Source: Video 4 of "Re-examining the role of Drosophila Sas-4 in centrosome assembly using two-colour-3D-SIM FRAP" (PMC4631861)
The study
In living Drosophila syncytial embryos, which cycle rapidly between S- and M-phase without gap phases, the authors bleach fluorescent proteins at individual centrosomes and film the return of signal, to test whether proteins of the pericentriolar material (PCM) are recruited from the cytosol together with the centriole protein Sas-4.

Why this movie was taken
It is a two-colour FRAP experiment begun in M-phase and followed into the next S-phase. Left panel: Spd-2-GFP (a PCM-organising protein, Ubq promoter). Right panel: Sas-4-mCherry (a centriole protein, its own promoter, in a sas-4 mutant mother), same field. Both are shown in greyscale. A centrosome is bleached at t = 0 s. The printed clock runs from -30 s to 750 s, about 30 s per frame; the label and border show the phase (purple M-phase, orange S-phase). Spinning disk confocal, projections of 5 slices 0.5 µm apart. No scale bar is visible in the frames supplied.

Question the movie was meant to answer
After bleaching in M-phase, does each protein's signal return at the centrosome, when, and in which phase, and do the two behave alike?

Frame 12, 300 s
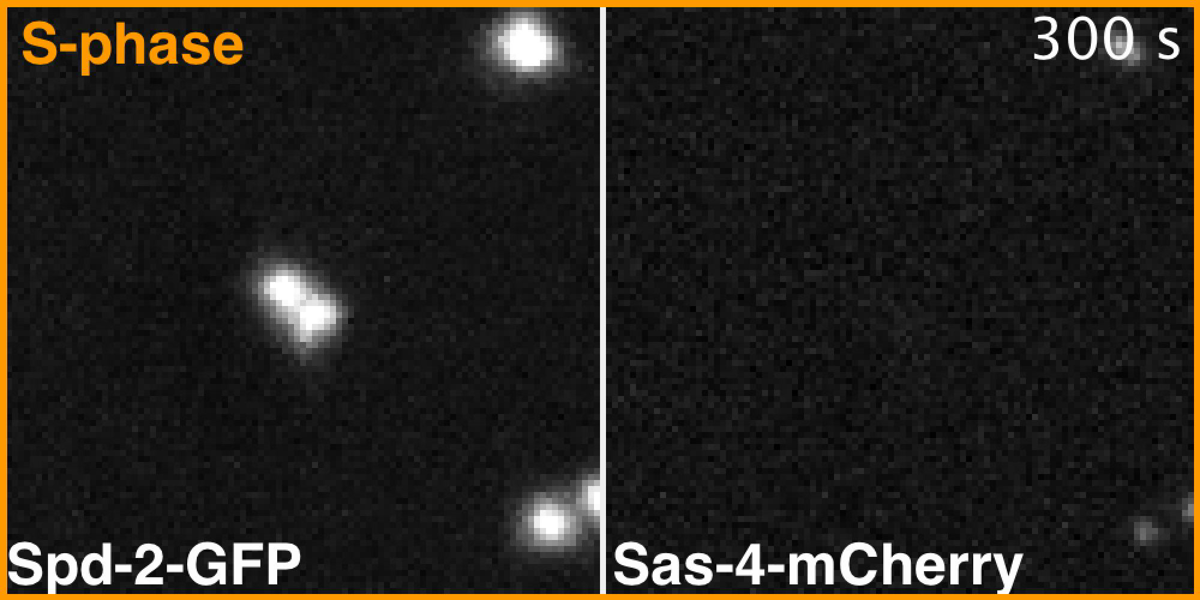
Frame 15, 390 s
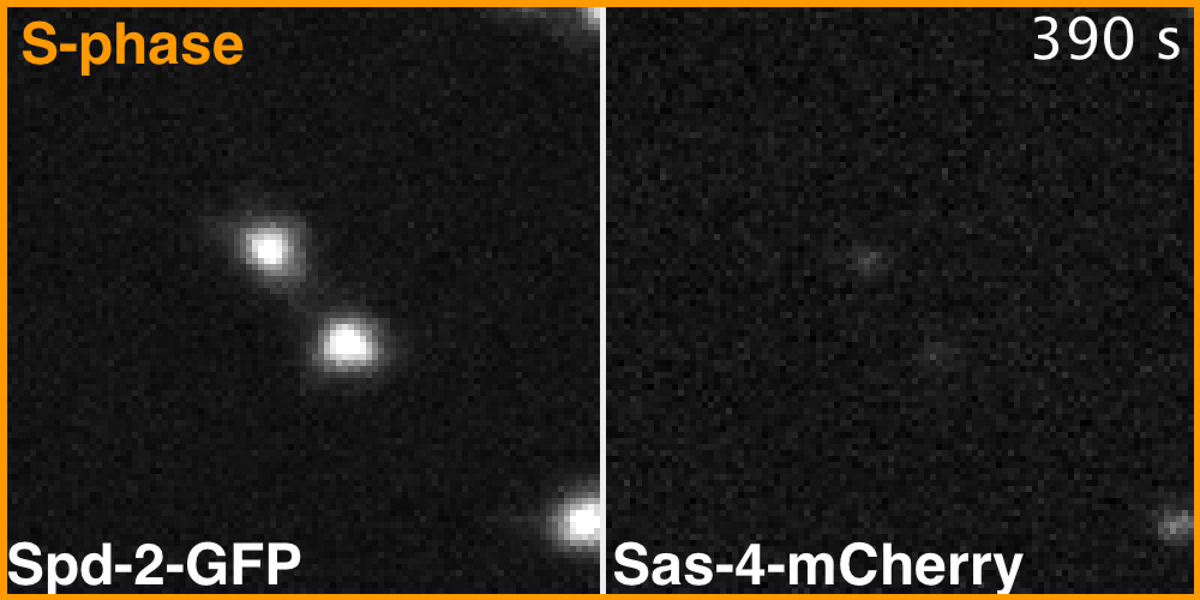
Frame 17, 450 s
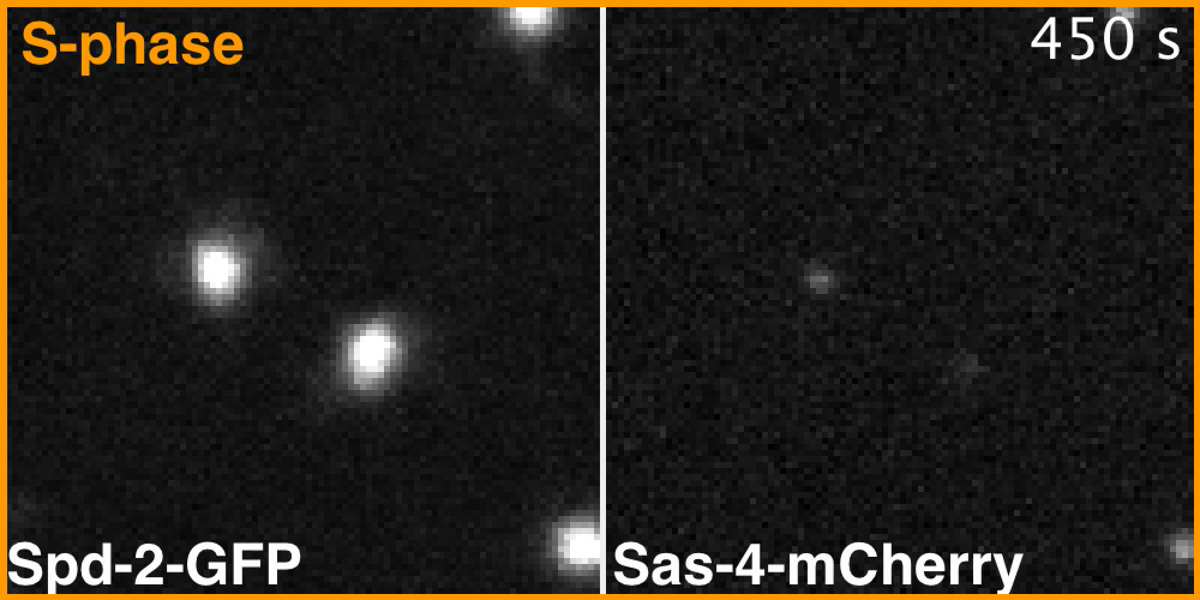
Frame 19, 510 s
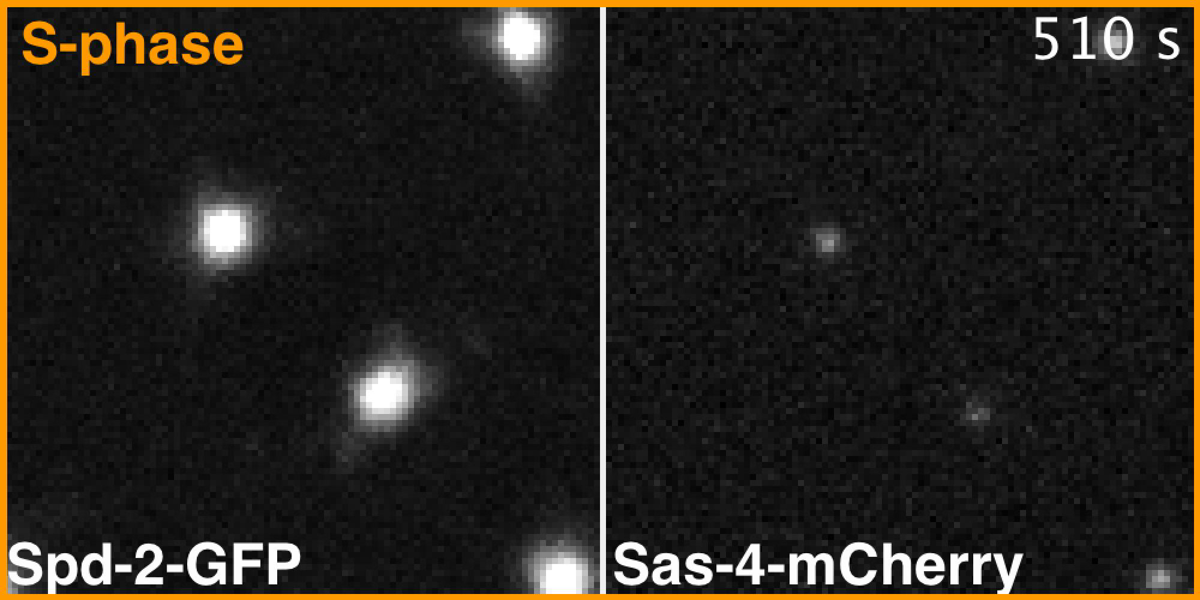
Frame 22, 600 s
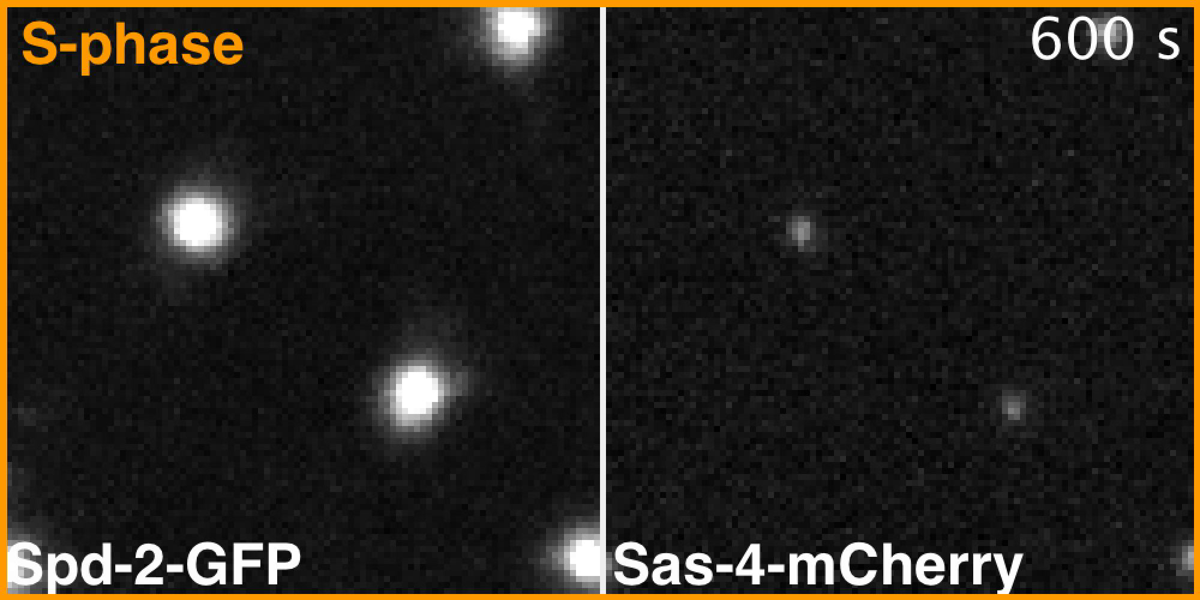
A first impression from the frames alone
Spd-2 flares occur mostly on the sister that is slower to regain Sas-4. Seen: the sister with weaker Sas-4-mCherry carries the 300 s tail, the 480 s wedges, the 510 s tail, the broad 630 s flare, the 660 s streak and the 720-750 s tails. Its partner stays mostly round, with a short outer tail at 390 s and a faint skirt at 510-570 s. Known: PCM scaffold in fly embryos moves outward and sheds flares along microtubules. Inference: mother and former daughter may differ in scaffold maturity or microtubule output, so a newly converted centrosome would hold its Spd-2 less firmly. The notes treat the flares and the Sas-4 inequality separately; their link is the new point. It rests on one pair.

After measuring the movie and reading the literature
One sister centrosome sheds more Spd-2 flares
In one fly-embryo centrosome pair, the sister slower to regain Sas-4 threw off more Spd-2 flares in all ten late frames, but not in the earlier frames when the Sas-4 difference was largest, and no second Spd-2 pair was available to test a link.

The proposed link could not be tested as it needs to be: there is one Spd-2 sister pair, no centriole-age marker, no microtubule label and no z-stack. The one timing test that could be run came out against it.

In fly syncytial embryos the PCM spreads outward from the mother centriole, and pieces of its outer scaffold leave along microtubules as flares. The first reader proposed that, after a bleached centrosome divided, the sister slower to regain Sas-4 shed more Spd-2, perhaps as the newly converted mother.

The late part is seen. With the symmetric skirt removed, the slow (SE) sister scores 319 against 124 for its partner at 480-750 s, higher in 10 of 10 frames and in at least 9 of 10 at every setting; a noisy round spot scores about 28. Simpler measures are weaker: halo brightness favours SE in 8 of 10 frames, halo area in 7. Sas-4 recovery is unequal, 3.6-fold at 420 s, falling to 0.9-1.3 by 660-750 s.

The early part is not. When the Sas-4 gap is largest, 360-450 s, the fast sister flares more in two frames and equally in two. Flare gap and Sas-4 ratio show no significant relation over frames 14-27 (Spearman -0.09, p=0.75) or 18-27 (+0.45, p=0.19). Successive frames are correlated, so this is one event, not ten.

Other centrosomes give mixed help. An unbleached neighbour scores 258 over 9 frames, near SE, and three unbleached centrosomes in Video 2 range from 137 to 268. Flaring thus varies about two-fold without bleaching. But unbleached scaffolds are fully labelled and partly cropped, so this does not prove SE ordinary. In Video 3, the only other pair, Cnn flares are equal (lower higher in 6 of 15 frames); its sisters regain Sas-4 almost equally, so it tests the link weakly. SE flares keep to one axis (37-75 degrees) across the line joining the sisters; NW shares it only to 600 s. A local geometric cause is inferred, not shown.

Age is unsettled. Two blurred M-phase frames hint that NW is the old mother, but Spd-2 is about equal or higher in SE soon after.

The source paper prints this pair in Figure 2C, where the Sas-4 inequality is visible but unmentioned; I found nothing in it on flares or sister differences. Spd-2 flares are reported when the scaffold is weakened (PMC4175739, PMC6733597), and old/new PCM inequality is known (PMC9156973). What remains new is one pair with a sustained difference.

Verdict: a real late difference in 1 of 1 Spd-2 pairs, most likely ordinary variation; its link to Sas-4 gain or centriole age is unsupported.

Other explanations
1. Centriole age: SE is the new mother, with a younger, less firmly held scaffold (about 20%). For: two-Gaussian fits give SE/NW Spd-2 flux of 0.54 at 180 s and 0.88 at 210 s, as if NW were the old mother; new-mother centrosomes start S-phase with less Polo. Against: two blurred frames only; from 240 s the ratio is 0.94-1.55, so the usual brightness rule for old/new fails. No age marker. Total DSas-4-GFP is reported similar at the two centrosomes in early S-phase. The decisive test, an age marker over many pairs, cannot be run here.

2. Depth, focus or projection (about 15%): flares may leave the 5-slice stack on the NW side. For: a neighbour fades and returns at 240-270 s. Against: Sas-4 spot concentration (about 0.44 vs 0.41) and Spd-2 core area (72 vs 75) are similar. Not excluded: tilt of flares out of plane.

3. Low Sas-4 itself weakens Spd-2 retention (about 3%). Against: wrong timing; Sas-4 goes to the growing daughter while Spd-2 is recruited around the mother.

4. Noise or display artefact (about 2%): argued against by the synthetic null and by ordering that holds at nine settings.

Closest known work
Nearest on Spd-2 flares: PMC6733597 (opened, passages): a few flares are ejected from Spd-2-11A-GFP centrosomes, and Spd-2 flaring can occur when the matrix is weakened. Same process; mutant protein, no sister comparison in the passages read.
PMC4175739 (opened, passages): Spd-2-GFP PCM leaves in small flares in cnn mutants; Cnn holds Spd-2 in the PCM. Mutant, no sister comparison of flares.
Nearest on sister inequality: PMC9156973 (opened, passages): new-mother centrosomes start with less Polo and catch up by the end of S-phase; PCM disassembly by flares deliberately not quantified.
PMC4046630 (opened, passages): DSas-4-GFP similar at the two centrosomes in early S-phase, Asl very unequal; new centrosomes lacking Asl do not add Sas-4.
PMC4542290 and PMC11804907 (opened, passages): Cnn/TACC flares on microtubules.
PMC5881511, PMC7327525 (opened, passages): no old/new growth difference in the passages returned.
Megraw 2002 is known only as cited; not opened.
Left as new: one wild-type-Spd-2 pair with a sustained sister difference in flaring.

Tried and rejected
First tracking script crashed on merged bodies and was replaced. Halo brightness, halo area, eccentricity and solidity separate the sisters weakly or not at all (SE>NW 8, 7, 7 and 6 of 10 late frames), because the symmetric skirt dominates. Two-Gaussian age assignment is ambiguous. Dose relation between flare gap and Sas-4 gap: not found. Scores for false peaks at frame edges and labels in a check were discarded. Not run because the data are missing: age marker, microtubule label, z-stacks, more Spd-2 pairs.

